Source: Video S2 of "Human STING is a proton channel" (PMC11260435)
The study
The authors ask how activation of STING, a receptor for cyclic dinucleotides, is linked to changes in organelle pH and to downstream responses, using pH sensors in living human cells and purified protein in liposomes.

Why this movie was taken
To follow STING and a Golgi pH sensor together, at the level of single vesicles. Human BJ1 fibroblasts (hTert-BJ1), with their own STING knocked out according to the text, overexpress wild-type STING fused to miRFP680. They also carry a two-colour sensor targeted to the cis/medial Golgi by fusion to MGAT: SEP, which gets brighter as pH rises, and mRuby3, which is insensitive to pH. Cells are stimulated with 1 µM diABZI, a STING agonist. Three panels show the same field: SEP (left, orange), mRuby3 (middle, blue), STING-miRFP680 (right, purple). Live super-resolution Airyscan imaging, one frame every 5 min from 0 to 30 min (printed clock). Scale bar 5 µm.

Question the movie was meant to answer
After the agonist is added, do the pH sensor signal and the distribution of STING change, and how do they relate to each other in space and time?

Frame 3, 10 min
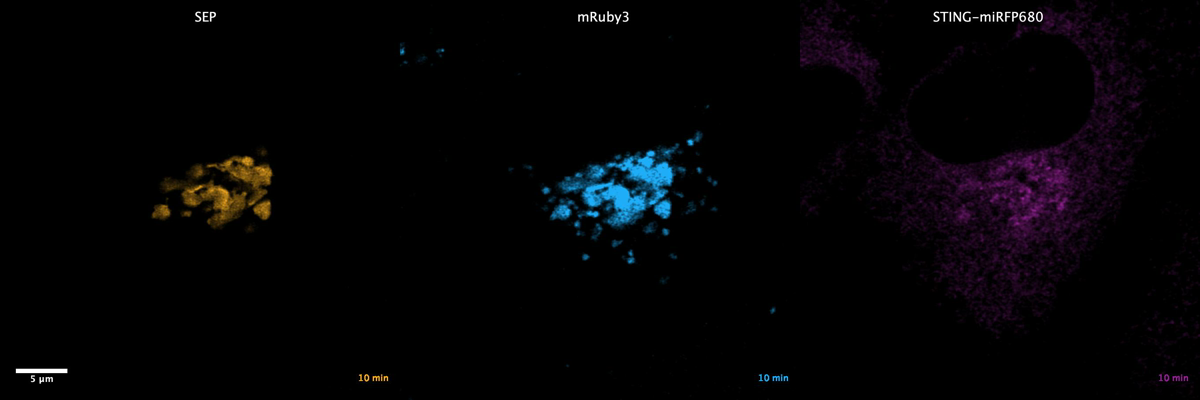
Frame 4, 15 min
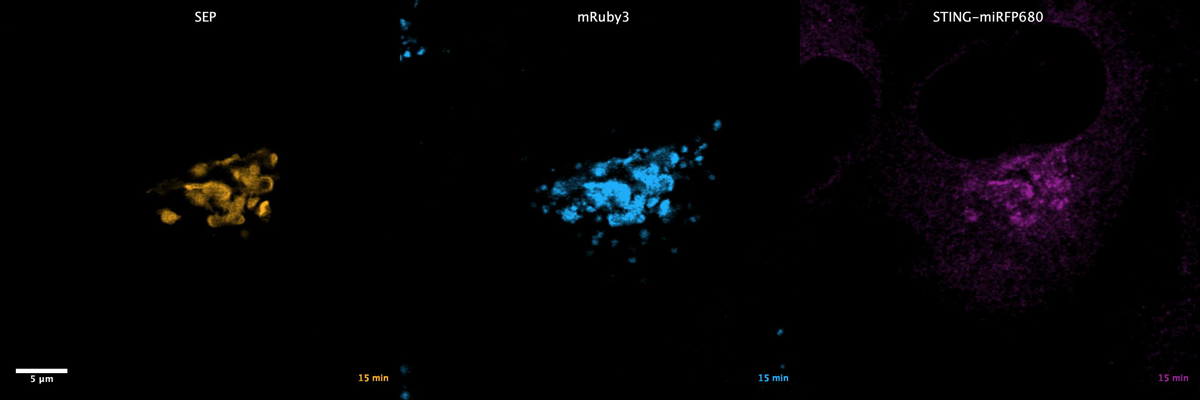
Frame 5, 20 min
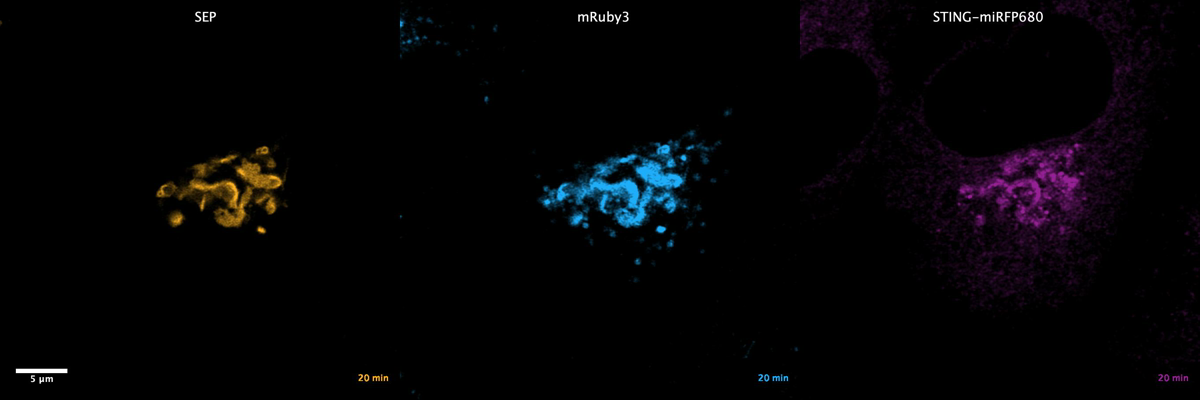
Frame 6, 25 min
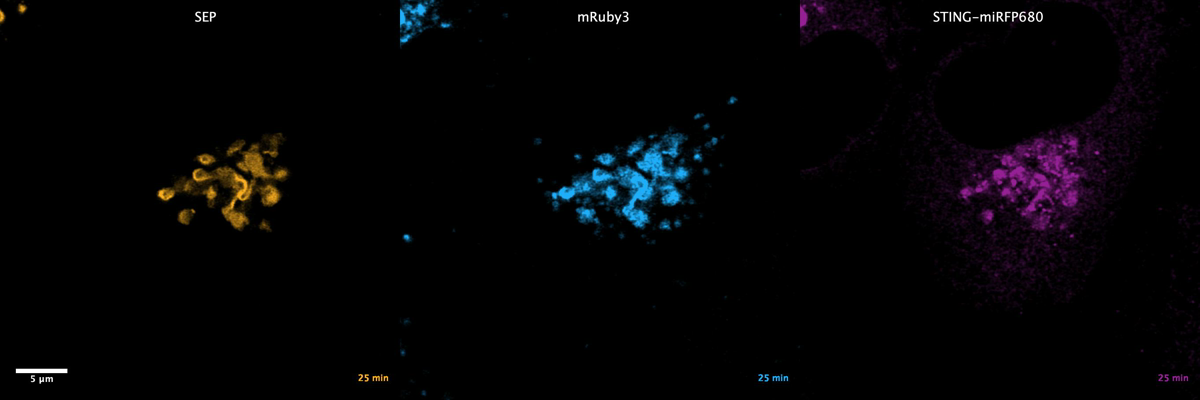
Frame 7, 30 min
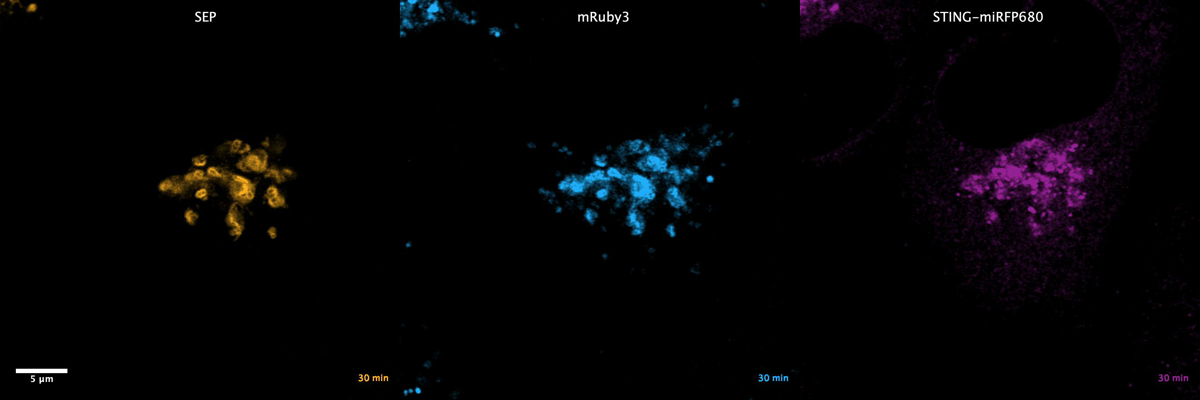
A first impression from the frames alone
Golgi ribbons curl and break into rounded, hollow bodies as STING builds up. Joined strands at 15-20 min give way to separate rounded bodies with bright SEP rims at 25-30 min. The central strand goes from an arch at 20 min to a bent strand at 25 min and a compact body at 30 min. Most of this comes after the main SEP rise, so the order looks like pH first and shape later. Proton leak with compensating ion and water entry could swell cisternae, as monensin-type ionophores are known to do. STING-driven membrane export or curvature could also vesiculate the ribbon. The arch becoming a body suggests a cisterna curling or closing on itself, but rotation through the section could look the same.

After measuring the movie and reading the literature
Golgi rings appear in one STING-activated cell
In the one human cell filmed at high resolution, small ring-like Golgi bodies go from none to about five in the half hour after the immune protein STING is switched on, which may be a live view of Golgi swelling another group has already reported.

When STING is switched on it leaves the ER and gathers on the Golgi, whose lumen becomes less acidic. The first reader proposed that Golgi strands then curl and break into hollow, rounded bodies. What could not be tested comes first: there is one stimulated cell at this resolution, no unstimulated one, and no volume. Neither cause nor mechanism is tested.

What is seen is narrower than the claim. The SEP panel shows patches at 0-5 min, edged strands at 10-15 min, an arch at 20 min, an S-bend at 25 min and a compact looped body with small rings at 30 min; the strand appears in mRuby3 and STING too. In this 1 of 1 cell, separate closed SEP rings number 0, 0, 1, 2, 3, 4, 5 over the seven frames, and dimming the late frames keeps them.

Several measurements go the other way. Strict criteria give at most two rings in any frame; shuffled texture gives up to three at 20 min; added noise raises the count; mRuby3 rings barely change, though up to 22% of its pixels are clipped. Break-up shows at one threshold and not at a looser one, solidity gives no consistent rounding, and SEP area is flat after 10 min. Ridge strength does not rise. Summed mRuby3, which should ignore pH, rises 27% and later falls 17%, suggesting a plane shift. The authors analysed one of eight planes, so tilt can mimic curling. Movie S1 cannot resolve rings, its diABZI pieces shrink at only one of two thresholds, and its controls are unlit.

On order, about three quarters of the SEP rise is over by 10 min, before most rings, but STING is climbing on the same frames. Proton leak with water entry and arriving membrane therefore predict the same order.

The source paper's Fig. 2E appears to show this cell at 0 and 30 min with separated bodies, uncommented in the passages found; its plots concern STING and pH. Fig. S2 was read by legend only. The nearest paper opened, Xun et al., already reports swelled Golgi stacks at 30 min when STING occupies the Golgi, in fixed U2OS cells. Golgi enzymes can also look ring-like in normal ministacks.

I judge this probably (about 50%) a live glimpse of that known swelling, with movement or focus the main rival (30%). The leak-driven osmotic reading stands at about 10%. Measuring the existing eight-plane stacks beside unstimulated cells would decide most of it.

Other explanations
(1) Golgi movement, tilt or focus change, about 30%. For: one view shown; the authors took 8 planes 0.15 µm apart and analysed one; mRuby3 total rises then falls; Golgi enzymes can look like disks or inner rings in normal nocodazole ministacks seen en face (MGAT isoform of the sensor not established). Against: the SEP ring count rises over several frames and in several bodies. 
(2) Visibility, existing rims revealed by brighter SEP, about 10%. For: little mRuby3 trend. Against: dimmed frames keep rings; mRuby3 is clipped. 
(3) Noise or Airyscan processing, about 5%. For: null reaches 3 at 20 min and added noise raises counts. Against: null is 0 at 30 min; strand outline shared by three channels. 
(4) Imaging stress or spontaneous remodelling, about 5%: no high-resolution unstimulated cell, so untested. 
(5) Proton leak with osmotic swelling: a mechanism within the best explanation, about 10% of the total, untested. For: SEP rise leads. Against: area flat after 10 min; STING arrival also leads. Early C53 could not separate it, since it disrupts STING trafficking.

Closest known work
PMC10897221 (Xun et al., EMBO Rep 2024; opened), nearest. Same: when STING occupies the Golgi, 'striking morphological changes' with swelled Golgi stacks at 30 min, later returning to rest. Different: fixed U2OS cells with cGAMP, GM130/Golgin97. Left as new here: only a live, single-cell sequence with ring-like cis/medial bodies beside a pH sensor. I read its text, not its figures. 
PMC6294550 (opened): enzymes as disks or inner rings in normal ministacks; rival source of rings. 
PMC10511044 (opened): live Airyscan of TBK1 at TGN after STING stimulation; no swelling in passages read. 
PMC10014584 (opened): post-Golgi STING vesicles and lysosomal uptake; different stage. 
PMC11015003 (opened): commentary; no shape claim in passages read. 
PMC9402428 (not opened): NLRP3 stimuli disperse the TGN. 
PMC11423986 (not opened): monensin and related ionophores dilate Golgi after 48 h.

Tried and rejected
Enclosed-hole counts: 0 holes at 30 min where rings are visible, so insensitive. Ring template: fired on gaps between bodies, null 3-16. Ridge fraction: 0.33 at 0 min, 0.29 at 30 min, no rise. Basins: 0, 4, 3, 2, 2, 4, 5, little trend. The isolated-ring test was the fourth design, made after seeing the frames, so its trend is descriptive. Hand-placed radial profiles drifted off rings and are not used. A check gave no output and was rerun smaller as a check. S1 comparison with DMSO/C53 rejected: Golgi barely lit.

